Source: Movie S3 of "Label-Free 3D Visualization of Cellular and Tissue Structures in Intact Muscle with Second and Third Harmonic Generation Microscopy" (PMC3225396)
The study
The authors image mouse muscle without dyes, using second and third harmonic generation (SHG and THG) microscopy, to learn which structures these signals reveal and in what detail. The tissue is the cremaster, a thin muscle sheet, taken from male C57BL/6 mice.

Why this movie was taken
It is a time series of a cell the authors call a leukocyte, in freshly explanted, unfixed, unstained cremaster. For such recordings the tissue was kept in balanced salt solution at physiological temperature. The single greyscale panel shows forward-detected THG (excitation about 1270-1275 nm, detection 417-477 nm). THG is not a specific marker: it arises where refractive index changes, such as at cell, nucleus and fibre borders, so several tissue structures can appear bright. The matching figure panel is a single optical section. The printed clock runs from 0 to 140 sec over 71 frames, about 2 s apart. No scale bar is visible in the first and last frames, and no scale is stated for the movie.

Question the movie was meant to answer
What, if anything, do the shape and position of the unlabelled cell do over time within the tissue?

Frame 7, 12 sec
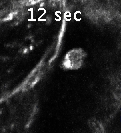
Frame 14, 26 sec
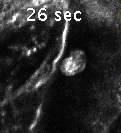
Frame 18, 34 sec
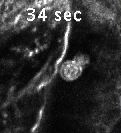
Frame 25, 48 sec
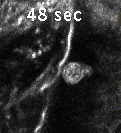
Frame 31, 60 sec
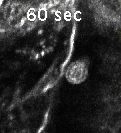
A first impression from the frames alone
The THG-bright contents pack at the rear during movement and disperse when the cell stops. Seen: an intense compact cluster lies on the trailing side at about 4 to 16 s, again at 82 to 98 s, and inside the rear at 120 to 128 s. While the body stays beside the border (about 32 to 76 s) the contents are spread as an even speckled or ringed texture. Known: leukocyte granules can give strong THG, and in some motile leukocytes lysosomes gather at the rear. Inference: cluster compactness may be a reversible, label-free readout of polarity. Gathering (from 82 s) comes before rear release (about 92 s), so it may predict it. The recurrence in one cell is the notable part, but cell rotation could also bring a dense region in and out of the section.

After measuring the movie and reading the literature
Bright cell contents bunch at rear while crawling
In one unstained white blood cell in mouse muscle, optically bright material bunched at the rear on the two occasions when a set-off could be seen cleanly and was more even while the cell sat still, but whether the material moved or the cell merely turned, and how the bunch disperses, cannot be told from this single optical slice.

What is missing comes first. This is one cell in one optical section. It has two usable gatherings, no clean dispersal, no volume to exclude rotation and no dye to name the bright material.

Crawling leukocytes usually carry lysosomes and granules behind the nucleus (known with labels). The first reader proposed that this sorting is visible without dye, reverses when the cell stops, and predicts rear release.

The contrast between states is real. The brightest patch relative to the cell median is at least 2.36 at 4-16 s, at most 1.43 at 32-80 s, and at least 1.80 at 82-108 s. The bright pole is on the rear side in 2 of 2 set-offs seen in a stable plane. In the first, the rear brightens, the front dims and the total hardly changes, as moving material would give; a round dark area lies ahead of the cluster. The even stationary texture at 46-80 s and the second cluster share a tissue plane (at least 0.94).

Several results go the other way. The only dispersal linked to a stop coincides with a lasting plane change, and the third cluster appears at the largest plane step in the movie. Reversibility is therefore not shown. Within the second movement the packing weakens as the rear advances (Spearman -0.65 with rear speed; 0.13 in the first), so it is not a readout of speed. Total section signal rises by 20-30% in the second gathering, as rotation or new signal in the plane would give. Movie S2's moving cell is no more off-centre than its neighbours (8 of 13 stationary objects equal or exceed it). In Movie S1, 23 of 159 sections of roundish bright objects, motility unknown, carry a comparable off-centre patch.

Prediction fails: in the first set-off gathering and rear advance are simultaneous; in the second the pseudopod and a slow creep of the rear, from about 68 s, come before gathering at 82 s, and only the large step at 96 s comes after.

Ordinary polarity, with organelle-rich cytoplasm behind an organelle-poor region, remains the best account (about 55%). Rotation is close behind (about 30%). The source paper prints the pole in Fig. 3C stills but mentions only pseudopods; its Fig. 4 warns that chromatin too is THG-bright. The nearest known work, PMC8184920, shows dyed lysosomes at the rear of migrating dendritic cells. What remains is a label-free look-alike in one cell: a new case of a known kind. Volume THG of many cells with lysosome and DNA dyes would decide.

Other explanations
(1) Rotation or tilt brings a permanent off-centre dense region into the section, about 30%. For: single section; total rises about 20-30% in gathering 2; S1 has off-centre bright patches in 23 of 159 roundish sections. Against: both clean gatherings put the pole at the rear (only 2 events); gathering 1 conserves the total. Not excluded: tissue correlation does not report the cell's own rotation. 
(2) Plane steps alone, about 5% for the whole pattern, but they can account for the first dispersal, the loss at 110-112 s and the reappearance at 114 s. Against for the rest: gatherings 1 and 2 occur in stable planes. 
(3) THG geometry, with a narrow steep-sided rear shining more, about 5%. For: gathering 2 coincides with narrowing; the paper notes walls parallel to the optical axis are brighter. Against: the strongest cluster is in a roundish cell (eccentricity 0.58-0.73). 
(4) The bright material or the speckled ball is partly nuclear: the paper shows that nuclear borders and chromocentres are THG-bright (Fig. 4), about 5%. Not testable without a DNA dye. 
(5) Saturation or display scaling: rejected, since front dims while rear brightens in the same frames.

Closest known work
Nearest: PMC8184920 (opened, passages): in migrating dendritic cells in 3D collagen, dyed lysosomes lie in the cell body and rear in the contraction phase, and at periphery and uropod in polarised but perinuclear in non-polarised cells; they promote myosin II. Same: rear packing with polarity. Differs: labelled, in vitro, many cells. What is left as new: only that a similar-looking pattern shows label-free in THG in one cell in explanted tissue. 
PMC13503823 (opened, passages): endo-lysosomes at the uropod of polarised T cells; labelled and electron microscopy. 
PMC4221698 (opened, passages): primary granule exocytosis at the neutrophil rear, proposed to aid uropod release. 
PMC5109028 (opened, passages): THG reflects leukocyte granularity, nuclei dark; passages read show no migration dynamics. 
PMC11466647 (opened, passages): THG marks organelles; signal inversely related to plasma-cell motility, between cells. 
PMC9179490 (abstract only): centrosome behind nucleus in migrating Dictyostelium. 
PMC4059650 (opened, no relevant passage). Eight searches found no label-free THG report of rear packing in a migrating leukocyte.

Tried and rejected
First masks merged with the bright border in many frames and were discarded; frames 18-37 were re-segmented with the border cut off and checked with a peak/median measure using a small fixed disc in frames 17-41. The sudden front and centroid jump at frames 41-42 is partly a mask effect, because the thin pseudopod was removed before then. Lagged correlation was higher with speed leading (0.83 at 5 frames) than with index leading (0.47-0.49): it does not support prediction, and with so few events and a plane change is not interpretable; nominal p values are not used. Automatic dark minima in frames 42-55 lie at the dim front edge and were not taken as a nucleus. S2 offset uninformative; S1 survey cannot identify cell type or motility. No micrometre conversion was made.

